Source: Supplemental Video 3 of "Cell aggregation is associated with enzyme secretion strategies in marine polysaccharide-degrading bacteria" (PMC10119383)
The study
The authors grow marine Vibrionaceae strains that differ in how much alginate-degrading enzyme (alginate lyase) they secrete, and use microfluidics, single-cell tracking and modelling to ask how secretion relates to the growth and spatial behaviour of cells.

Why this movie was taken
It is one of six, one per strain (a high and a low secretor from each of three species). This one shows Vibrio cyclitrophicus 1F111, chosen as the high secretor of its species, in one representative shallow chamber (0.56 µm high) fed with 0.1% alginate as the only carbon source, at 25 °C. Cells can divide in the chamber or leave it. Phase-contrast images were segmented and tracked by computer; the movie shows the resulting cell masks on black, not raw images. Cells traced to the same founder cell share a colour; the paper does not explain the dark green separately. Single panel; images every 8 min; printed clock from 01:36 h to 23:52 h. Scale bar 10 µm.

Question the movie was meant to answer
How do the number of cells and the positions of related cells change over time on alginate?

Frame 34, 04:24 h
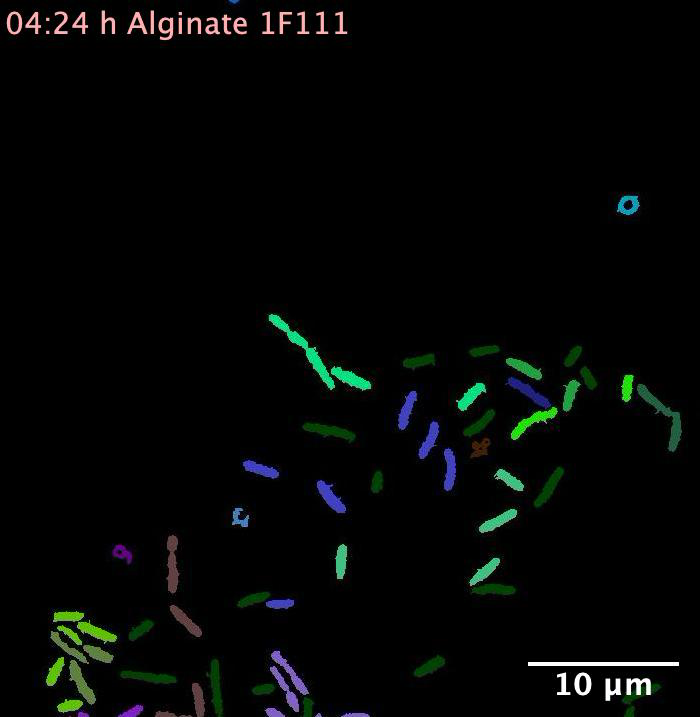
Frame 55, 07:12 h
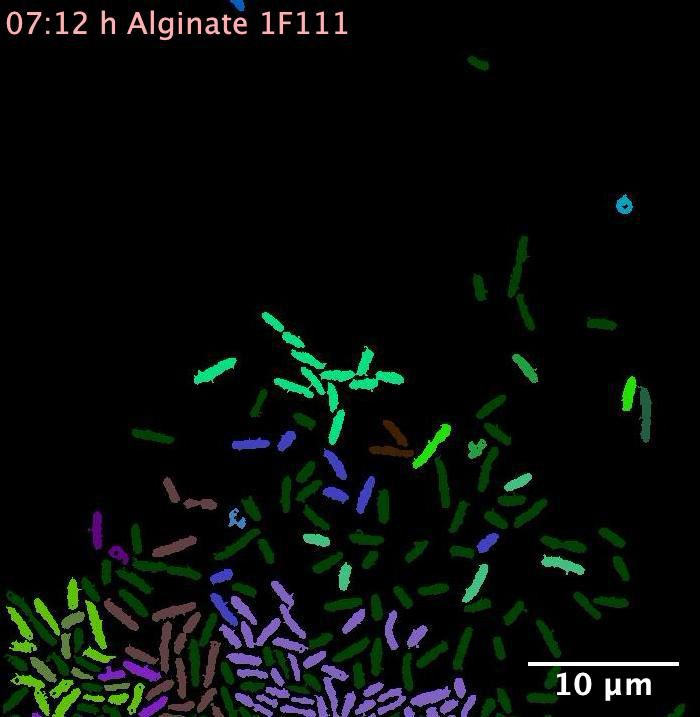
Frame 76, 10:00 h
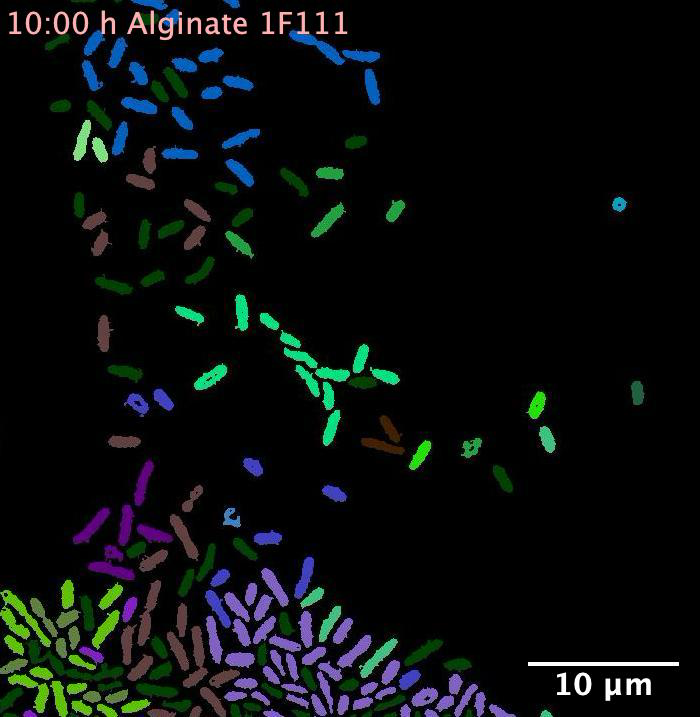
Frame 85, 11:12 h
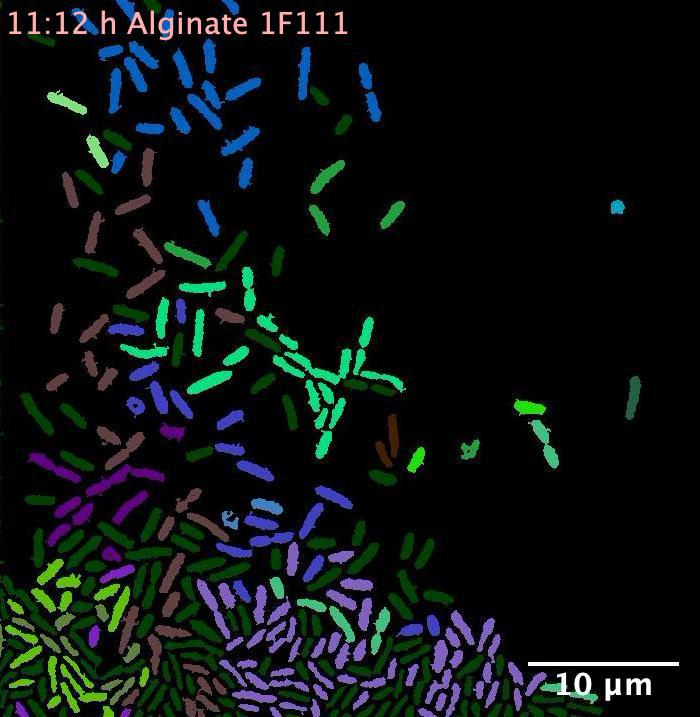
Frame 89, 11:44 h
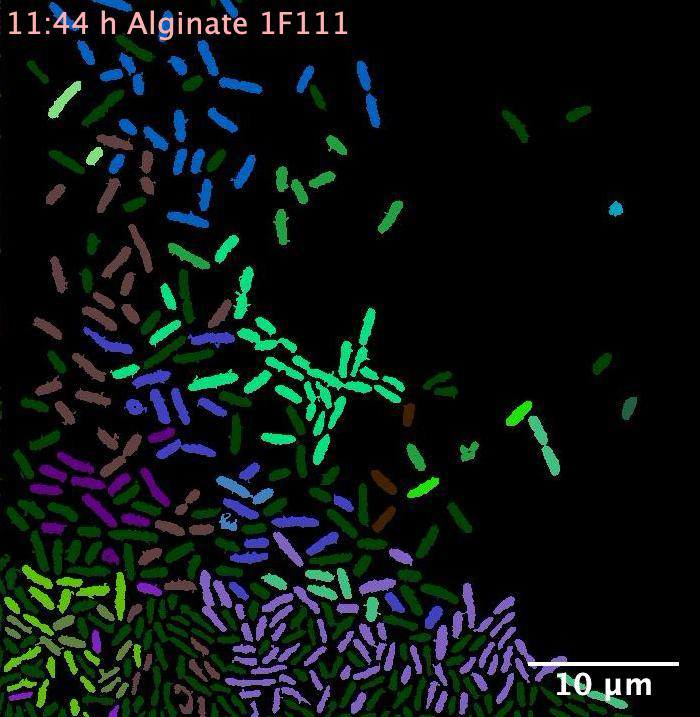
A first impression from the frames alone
A wave of loose cells seems to cross the chamber: it fills the middle, reaches the top, gathers at upper left, and leaves the middle nearly bare. Seen: unassigned rods multiply mid-chamber between 06:40 and 07:12 h, are scattered to the top by 07:52 h, and thin out from the right. By 09:52 h they are mostly at upper left, and mid-chamber is almost empty. Total number barely changes from about 07:12 to 10:00 h. The filling is too fast for local division alone. Inference: this may be a transient motility episode or chemotactic band passing through, not a slow balance of birth and loss. It occurs once, after the first fast growth, when alginate oligomers could have built up or run short. Prior work cited in the notes on strain ZF270 links alginate breakdown products to motility and dispersal. A pulse of fluid movement would be the simple alternative.

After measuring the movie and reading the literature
Bacteria pause growth, scatter, then restart together
In one chamber, for about two and a half hours, the bacteria that stayed still enough to measure showed no average growth while many others came loose and spread out, and then growth and settling resumed within about 16 minutes.

What cannot be tested comes first: there is no second 1F111 chamber, flow record or raw image here, so the cause is inferred.

The redistribution is real. Between 06:48 and 07:20 h the lower pack loosens from 97 to 78 objects while the region above fills; over two more hours cells gather at top left, from 2 to 39, and the right half empties. The total stays at 143-164.

The more telling fact is a pause in growth. Cells that stayed in place lengthened by about 0.35 per hour before 06:48 h, not measurably from 07:12 to 09:44 h, and by about 0.36 per hour soon after. The central part of the pause rests on 441 frame-to-frame measurements of stationary cells, a quarter to two fifths of those present. Total cell area tells the same story. All four zones with enough cells stop and restart together; the top had too few. Width fell by about a fifth in the centre but hardly in the pack, and rose in all five zones at 09:36 h. Loose cells then settled, overlap rising from 0.21 to 0.50.

Static specks and the absence of clear drift argue against a focus change or fluid push, but one step, 09:28-09:36, has few matched cells and could hide a flush or time gap.

A wave set off by alginate fragments fits poorly: in the related strain ZF270 they cause dispersal with faster growth. Dispersal without growth resembles carbon starvation in Pseudomonas biofilms. A quick restart at nearly unchanged cell number suggests an outside cause such as a feed interruption; each replicate had its own channel, and none of five other strains' movies shows a pause at these times, though they may come from other runs. Against this, loosening begins no later than the measured pause, and a similar thin, non-lengthening state appears late, when the chamber is crowded. If that late reading is real, cells can reach such a state unaided, so a self-made pause stays a serious rival.

The episode was not found in the text or main figures read. Figs 3H and 4B cannot show it, negative-growth cells were excluded, and the plot in Fig S5B was not seen. What is left as new is small: a reversible pause with dispersal and re-settling in one chamber of 1F111, and a caution for using this chamber's growth and dispersal values.

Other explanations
1) Self-generated pause: cells use up or foul their surroundings, stop, disperse, then adapt. About 0.30. For: follows the first fast growth; the similar late state at f101-128. Against: medium is replaced continuously; restart takes 2 frames at an almost unchanged 156-164 objects, and growth then carries past 340, so crowding at about 150 cells is not sufficient.
2) Motility or chemotactic wave triggered by alginate fragments, the first reader's reading. About 0.08 as the full explanation. For: digested alginate makes ZF270 motile. Against: there growth speeds up, here mean growth is zero. Swimming cannot be told from passive spread at 8-min intervals.
3) Fluid pulse alone. About 0.04: no clear common shift, and it does not explain a 2.5 h pause. A flush at f72->73 remains possible.
4) Focus, segmentation or hidden time gap. About 0.10: specks argue against focus but their sensitivity is untested; f72->73 has only 12 matched cells, and masks there become both shorter and wider.

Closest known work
PMC11493405 (opened, passages), nearest: V. cyclitrophicus ZF270, same group and chamber type; switching to digested alginate triggers motility and dispersal. Differs: imposed switch and faster growth. Left as new: dispersal coinciding with a growth pause and followed by restart and settling, in 1F111, in one chamber.
PMC3419228 (opened, passages): P. aeruginosa biofilms start dispersing within 5 min of glucose starvation, maximal at 2 h. Same kind of response; differs in species, bulk biofilm and imposed starvation; no restart in the passages read.
PMC13059767 (not opened; abstract opening): flow replenishes nutrients for P. aeruginosa and V. cholerae; relevant to feed loss only.
PMC10119383 (opened): source; no such episode found.

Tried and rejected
Focus change: static specks show no matching step, with one outlier and untested sensitivity. Fluid drift: no clear common shift. Travelling front of the pause: 4 of 4 testable zones change together within sampling, top not testable. Same-clock disturbance in other strains: 0 of 5 pause. Against my reading: the late near-zero state at f101-128, the negative mean (-0.09±0.03) at f65-68 that may signal measurement bias or shrinkage, the small thinning in the pack, width already falling before the event, and the 13B01 mobility rise. First all-movie run gave no output. Swimming versus diffusion cannot be decided.

